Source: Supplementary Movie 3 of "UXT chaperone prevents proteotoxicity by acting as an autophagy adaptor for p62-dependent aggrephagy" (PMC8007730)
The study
The authors ask whether the prefoldin-like protein UXT and the autophagy receptor p62 affect how cells handle misfolded protein. In Xenopus tropicalis they inject embryos with RNA for GFP-tagged human SOD1 mutants linked to ALS (A4V or G93A), with or without UXT RNA, targeting the central nervous system, and test motor function at stages 28 and 43.

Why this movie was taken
It illustrates how touch-evoked behaviour was scored. Single tadpoles sit in wells of a 24-well plate and are filmed through a dissection microscope in ordinary light; no fluorescent marker is shown. In the assay each tadpole is touched on the tail at least three times with the tip of a plastic microloader, and the best response counts. Three panels side by side carry printed score labels: 'Normal swimming', 'Reduced swimming', 'No swimming'. The stage, injected RNA and number of animals per panel are not stated. No clock or scale bar is visible in the frames supplied, and the playback speed is not stated.

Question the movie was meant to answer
What does a tadpole do after a touch on the tail, and how does this differ between the panels?

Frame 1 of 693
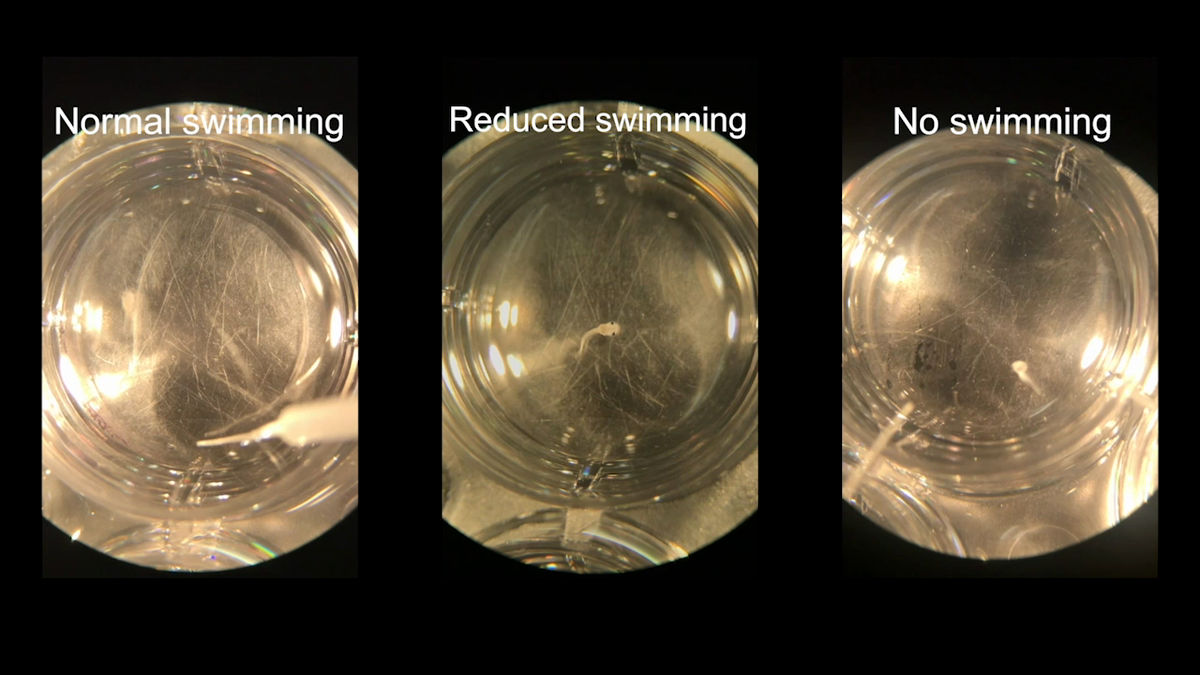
The system is a whole-body reflex, from skin touch to tail muscle. In Xenopus larvae, other work shows that Rohon-Beard sensory neurons, whose endings lie in the trunk and tail skin, carry a touch into the spinal cord. Relay interneurons there and excitatory neurons in the hindbrain and cord then start the swimming rhythm (PMC6292811). Crossed inhibition makes the two sides alternate, and motor neurons drive the segmented tail muscle so that bends travel from head to tail and push the animal forward. The touch is only a trigger; the circuit sustains the swim itself. Mutant SOD1 misfolds, and the study asks whether UXT helps neurons cope with it; swimming is the readout, though a weak response could also come from failing sensation, muscle or body form.

No response can be judged yet. The "Reduced swimming" tadpole lies mid-well with its body curved, which could be an active bend or a fixed posture. The "No swimming" tadpole has a rounded head and a short, tapering tail, and the probe is still well away from it, so its stillness would not yet mean failure. The "Normal swimming" tadpole is faint, a pale form beside the bright reflections, with the probe tip on the far side of its well.

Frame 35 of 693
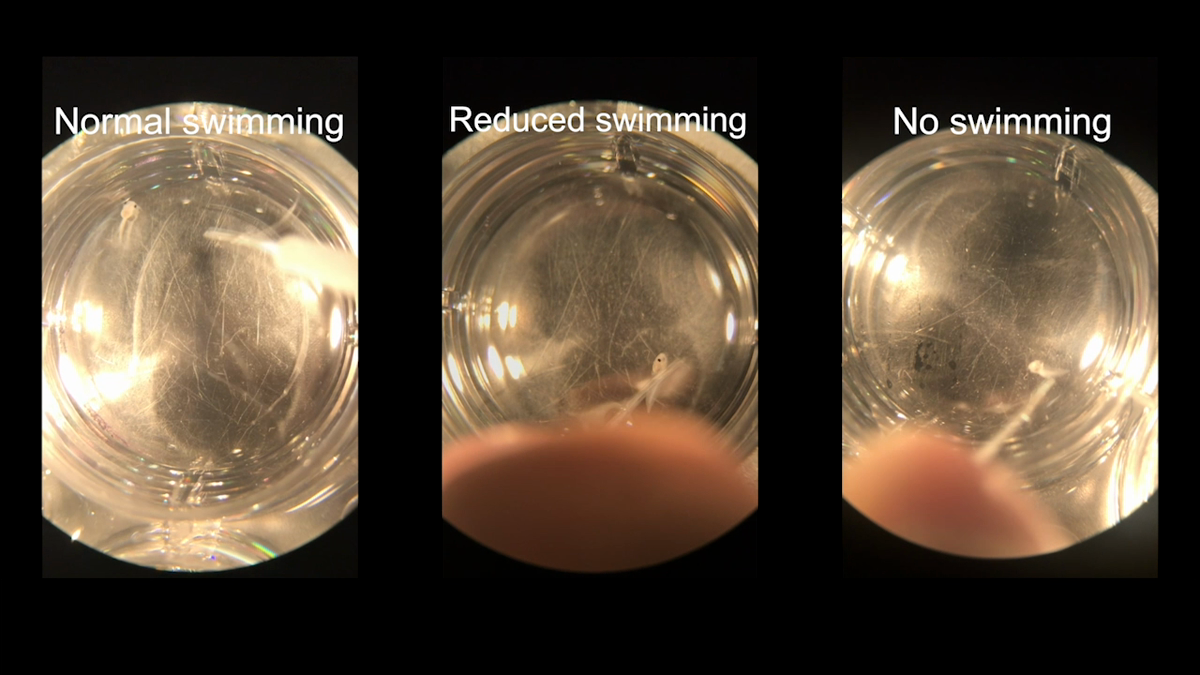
The "Normal swimming" tadpole is already travelling before I can see any touch. It moves headfirst about a third of the well's width, slowing as the probe comes up behind it. Because I can make out neither contact nor tail beats, this could be the end of an earlier swim, spontaneous swimming, or gliding; other work shows that beating skin cilia can propel Xenopus larvae slowly.

The "Reduced swimming" tadpole changes place and posture abruptly along with the lighting, so this is probably a cut in the clip rather than a swim. It then holds its position with the probe lying across its tail in projection, giving no sustained response. Its straighter body suggests the earlier curve was not fixed.

The "No swimming" tadpole stays put as the probe reaches its body. It turns slightly, probably pushed, though a weak flexion is possible. Without a propulsive burst, the failing step, whether sensory, circuit or muscle, remains open.

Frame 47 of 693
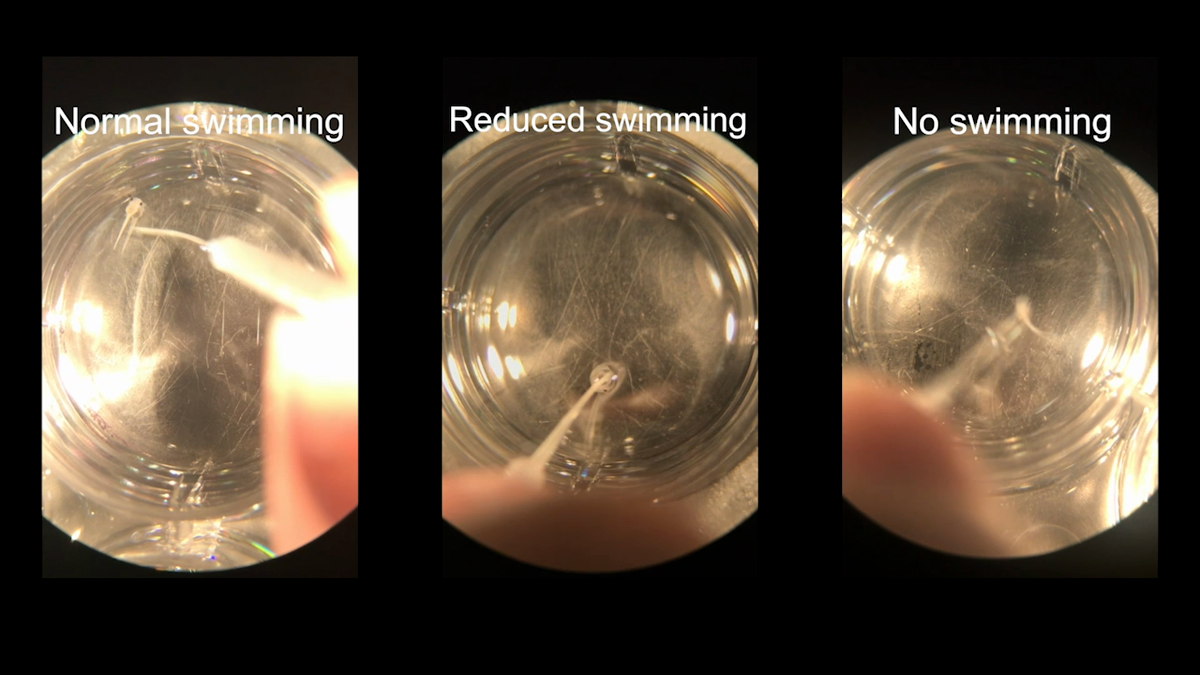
The "Normal swimming" tadpole is at rest before its next stimulus, so its earlier movement was a bout that ended. It barely shifts while the probe closes in, and only now does the tip reach its tail. Stopping argues somewhat against steady ciliary gliding. In other work, Xenopus swims end as the rhythm runs down or when head contact recruits inhibitory hindbrain neurons; neither cause can be identified here.

The "Reduced swimming" tadpole draws its head back and ends in what looks like a tight curl at the probe tip. If active, this would mean sensation, some spinal output and muscle contraction all work, but produce a bend instead of the alternating rhythm needed for travel. The probe could also be folding or dragging the body.

The "No swimming" tadpole moves about a fifth of the well's width, but the probe stays against it and its tail trails to one side. It is probably being pushed, with no visible self-propelled escape.

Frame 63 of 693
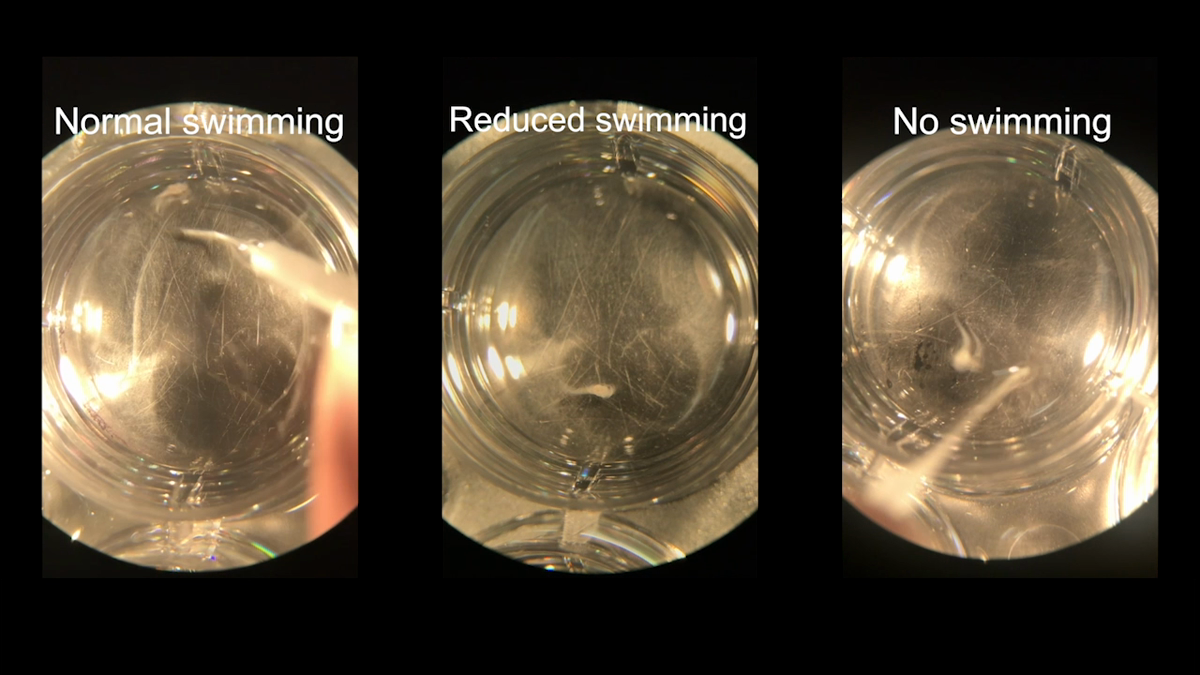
The touched "Normal swimming" tadpole turns a brief skin stimulus into an escape. The tip crosses its tail, and within a few frames the animal leaves that spot and appears farther along the wall with its body bent. This is the first movement here that clearly follows contact. It fits touch recruiting the swimming circuit, though the probe hides the takeoff and individual tail beats cannot be resolved.

The "Reduced swimming" tadpole stays hooked after the probe withdraws, then passes through a shallow S and nearly straightens with almost no net travel. Contact alone therefore cannot explain the bend. Probably one side's muscle contracted and then relaxed, with notochord stiffness helping it unbend; the S could also be a weak, slow travelling bend that produces little thrust.

The "No swimming" tadpole swings around and shifts while the probe is beside it. Its tail blurs, so a weak flick is possible, but once the probe separates it only settles nearby, tail still curved, consistent with pushing rather than a sustained rhythm.

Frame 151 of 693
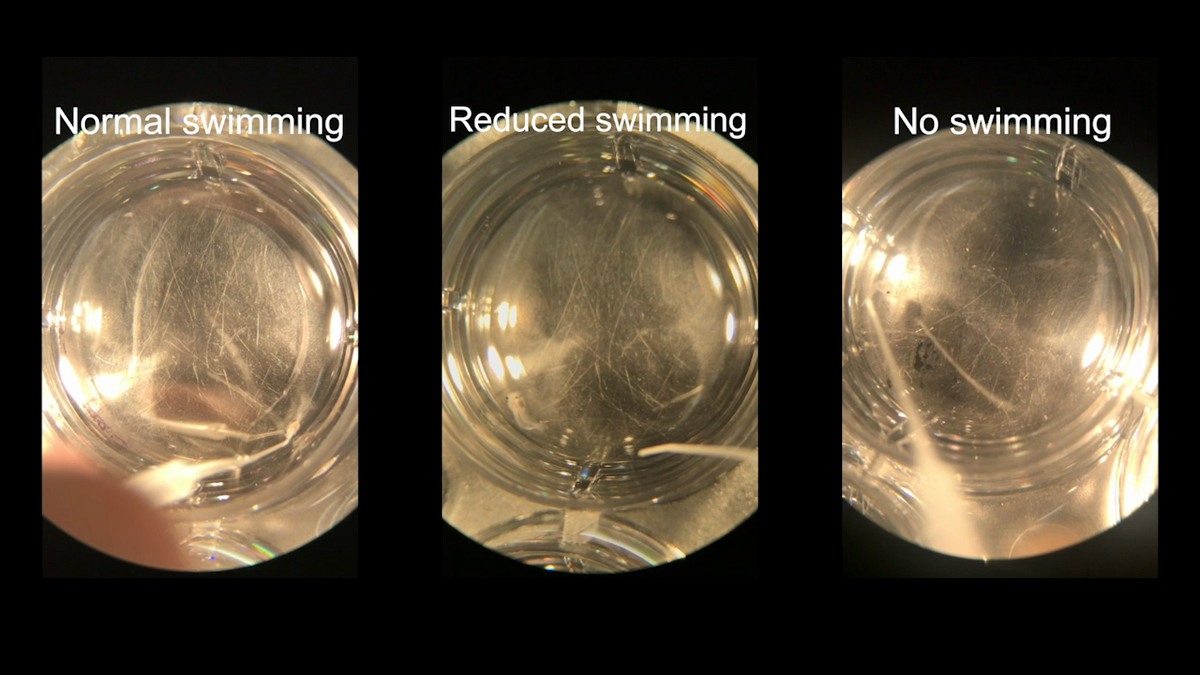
The "Normal swimming" tadpole keeps its escape going along the wall. It follows the upper wall round to the opposite side by about frame 85, then reappears low on that wall. There it creeps headfirst a further sixth of the well's width before the tip reaches it again, this time apparently at its head end rather than its tail. The probe is withdrawn along the same side, so I cannot exclude further touches on the way, but travel over that distance fits repeated alternating bends running down into a slow glide.

The "Reduced swimming" tadpole now shows self-generated movement. After another touch it shifts back and forth within one small part of the well, often hooked, while the probe stays well away. This weakens my earlier dragging explanation. Its spinal circuit and muscle probably still generate force, but an uneven left-right output, or a bent body, turns it instead of carrying it forward. Sensation remains untested by these unprompted moves.

The "No swimming" tadpole stays curled near the probe during contact, with no clear burst. When the probe then sweeps toward the bright side of the well, the tadpole blurs and travels the same way until I lose it in the glare. Moving together with the probe, it was probably pushed or carried by the water, though a brief swim is not excluded.

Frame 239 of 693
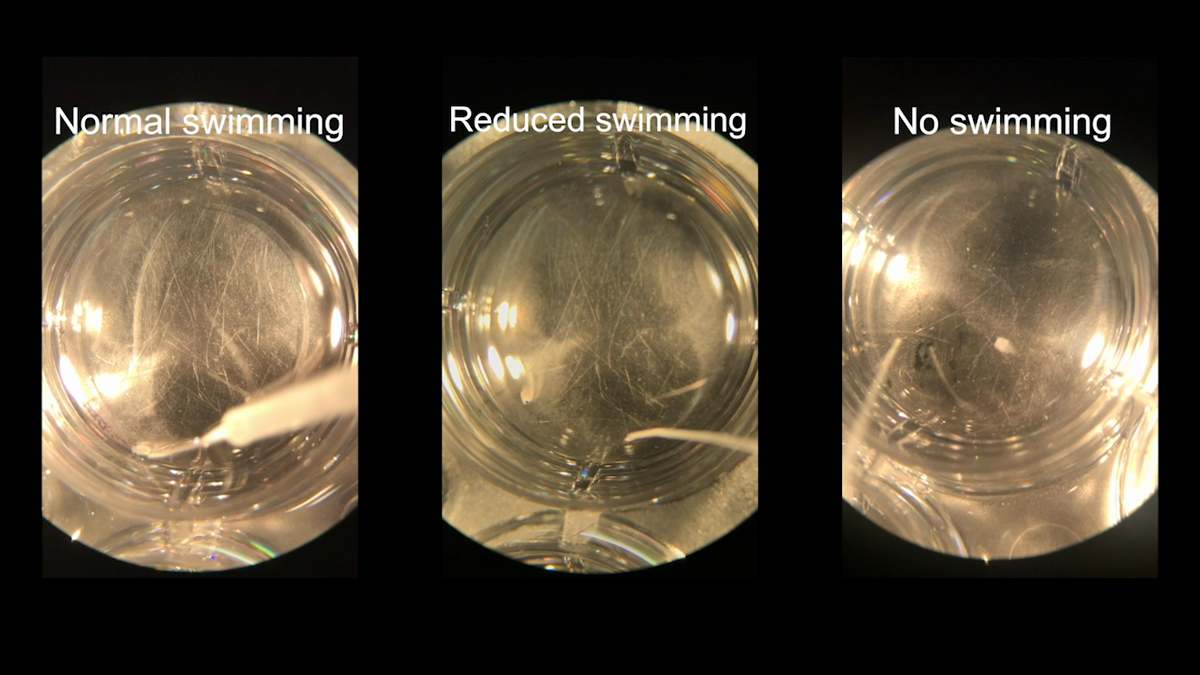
The "Normal swimming" tadpole now gives the clearest evidence that its circuit sustains itself. With the tip at its head end, it folds strongly to one side within two frames, then crosses roughly three quarters of the well in about ten frames. It carries on down the far wall, along the bottom and up the right wall, nearly a full circuit, while the probe is out of view, so pushing cannot explain the later travel. In other work head touch enters by trigeminal rather than Rohon-Beard neurons but reaches the same hindbrain neurons, whose mutual excitation and rebound after crossed inhibition keep the rhythm going (PMC6292811). By about frame 215 it slows at the right wall. Its sudden presence at the lower wall with the probe already there (about 225) is probably a join in the clip, so the end of the bout is not shown.

The "Reduced swimming" tadpole keeps shifting and turning within the same small area without touch, so muscle drive persists but yields little net travel.

The "No swimming" tadpole emerges from the glare and moves toward mid-well, probably dragged by the probe. After another apparent contact it barely shifts, its body compact and tail unresolved. That fits a failed escape, though not which step failed.

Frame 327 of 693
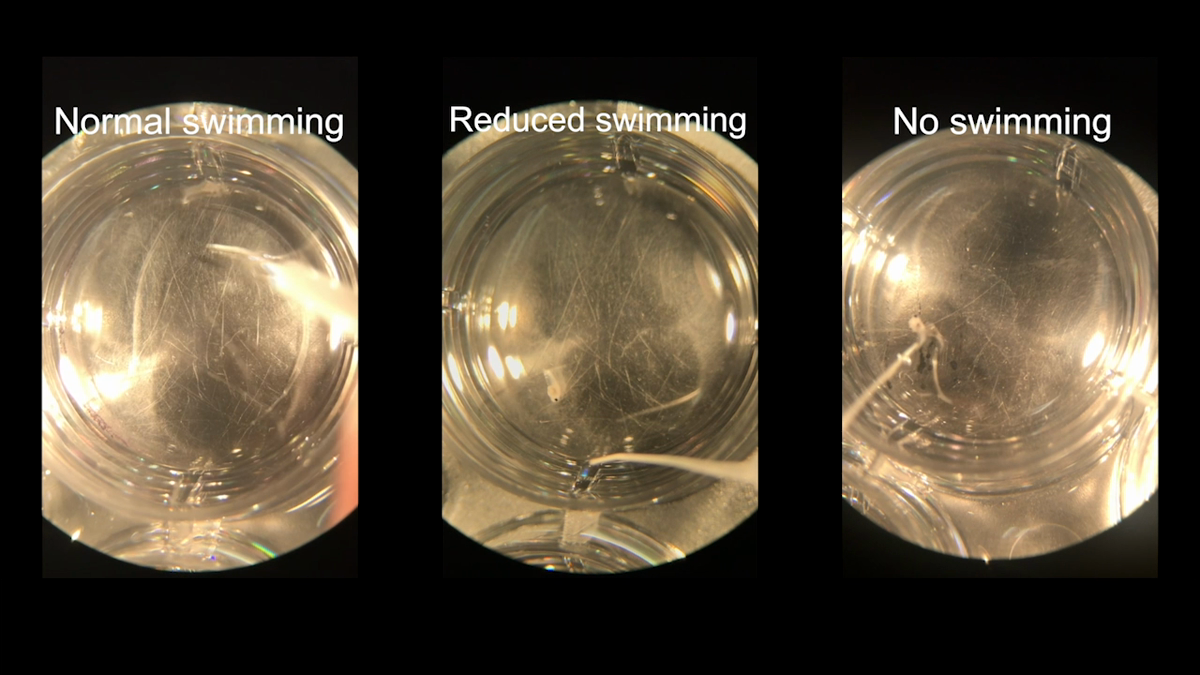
The "Normal swimming" tadpole turns a tail touch into a swim that outlasts it. With the probe tip along its tail by the lower wall, it bends (243-245), leaves and travels up the side of the well while the probe stays behind, slowing until it stops near the upper wall. That fits a rhythm running down, or head contact helping to end it. From about frame 260 this panel repeats its own opening frames, so the slow travel I first could not explain was the end of this touch-evoked swim, and the touch and departure at the upper wall are those of 47–63 shown again, not a new response.

The "Reduced swimming" tadpole alternately hooks, extends and turns without the probe, but stays in one small area. Muscle clearly contracts and relaxes; coordinated thrust is what is missing. Its pigmented eye suggests an animal well past stage 28.

The "No swimming" tadpole ends up to one side along with the probe, so it was probably dragged. It then holds place and bent posture once the probe withdraws, and barely shifts at renewed contact. Its tail, now seen as a short hook behind the head and doubled by reflection, shows the earlier compact shape was orientation or curling, not a missing tail.

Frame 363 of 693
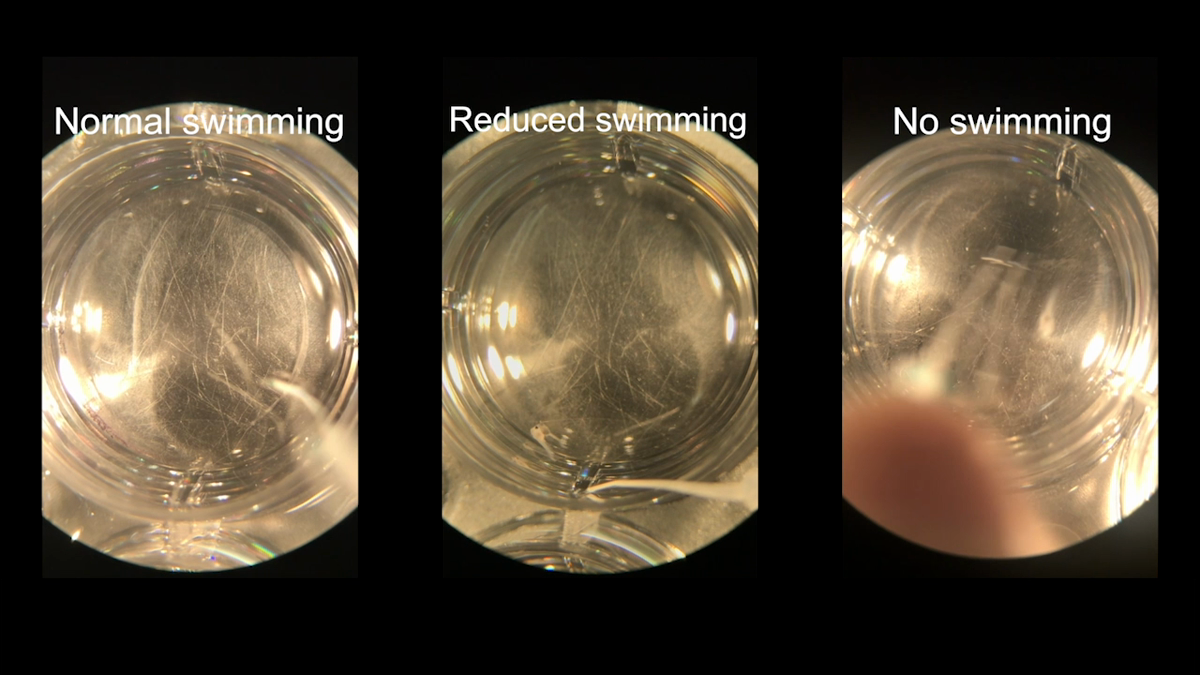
The "Reduced swimming" tadpole turns its bends into a little travel, without a touch. Hooking and turning as it goes, it shifts from its earlier patch toward the lower wall, about a seventh of the well's width, while the probe stays put. Its circuit and muscle can therefore produce some thrust, but the path remains short and halting, probably because the bends are weak, uneven or poorly alternated.

The "No swimming" tadpole is hooked and still until the probe tip draws along it and sweeps past; it then blurs and crosses nearly half the well in the same direction. Because the two move together, pushing, entrainment in the water or a brief swim all remain possible, although the body looks straighter afterwards. The long beaded line beside it is the probe's reflection; its real tail is the short hook behind the head.

The "Normal swimming" panel is still repeating earlier footage, here the tadpole's run along the upper wall to the opposite side, so it adds no new response.

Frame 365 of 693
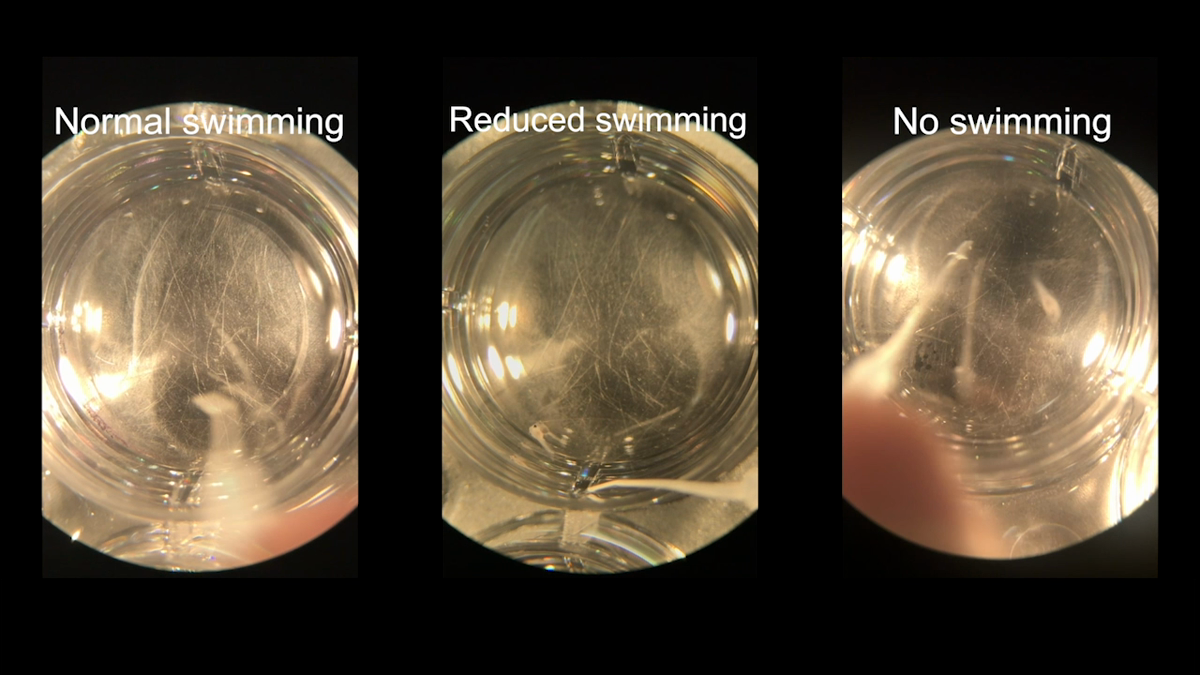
The "No swimming" tadpole is probably still being carried by water that the probe set in motion. As the probe pulls back to the other side, the tadpole turns by several tens of degrees and drifts a fraction of a body length, roughly tail-first, with its broad head end trailing. A head-to-tail wave of alternating bends should drive it headfirst, so this favours drift over swimming for this last step. The growing gap also makes direct pushing unlikely here. Its body stays fairly straight, with no S-shaped bend, so the earlier hook was not a fixed deformity; muscle tone or viewing angle may have changed. A single flick could still have helped turn it, because such a contraction could fall between frames.

The "Reduced swimming" tadpole stays hooked by the lower wall without clear travel, so its short advance has paused. The "Normal swimming" tadpole cannot be made out as its probe swings across the lower well, so no response can be judged.

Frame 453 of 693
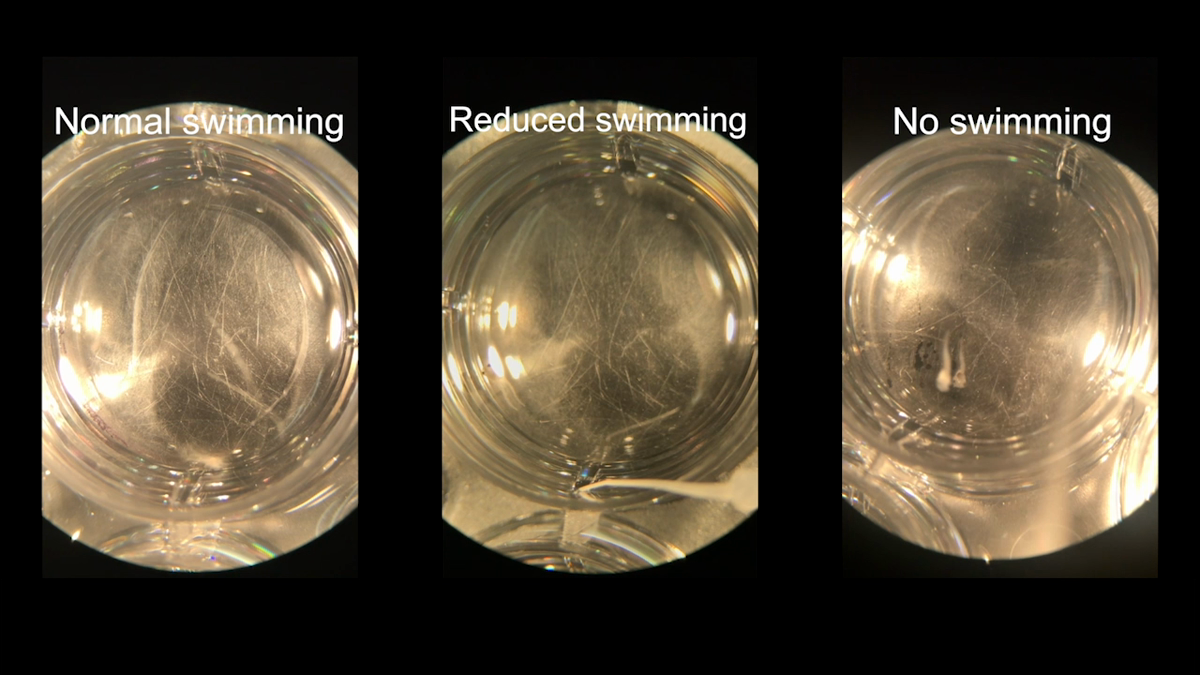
The "Reduced swimming" tadpole makes its longest unprompted journey so far, yet slowly. It extends, turns and works its way headfirst from the lower wall into the glare at the side wall, about a quarter of the well's width, with the probe far away. There its eye stays just visible beside the reflections while the tail repeatedly bends and straightens behind it. Muscle is still being driven, but against the wall it carries the animal nowhere.

The "No swimming" tadpole crosses to the other side, but first tail-first and turning through a large angle, following the probe's earlier withdrawal in that direction and slowing smoothly as the probe moves off again. That fits swirling water better than a swim, which should run headfirst. It then lingers near the probe, becomes obscured at contact, and reappears close by, reoriented and fairly straight. No sustained escape follows. The paired outlines are probably the animal and its reflection, not two tadpoles.

The "Normal swimming" panel again shows the escape of 151–169 and the travel that outlasted it; this is the same recording repeated, not another trial.

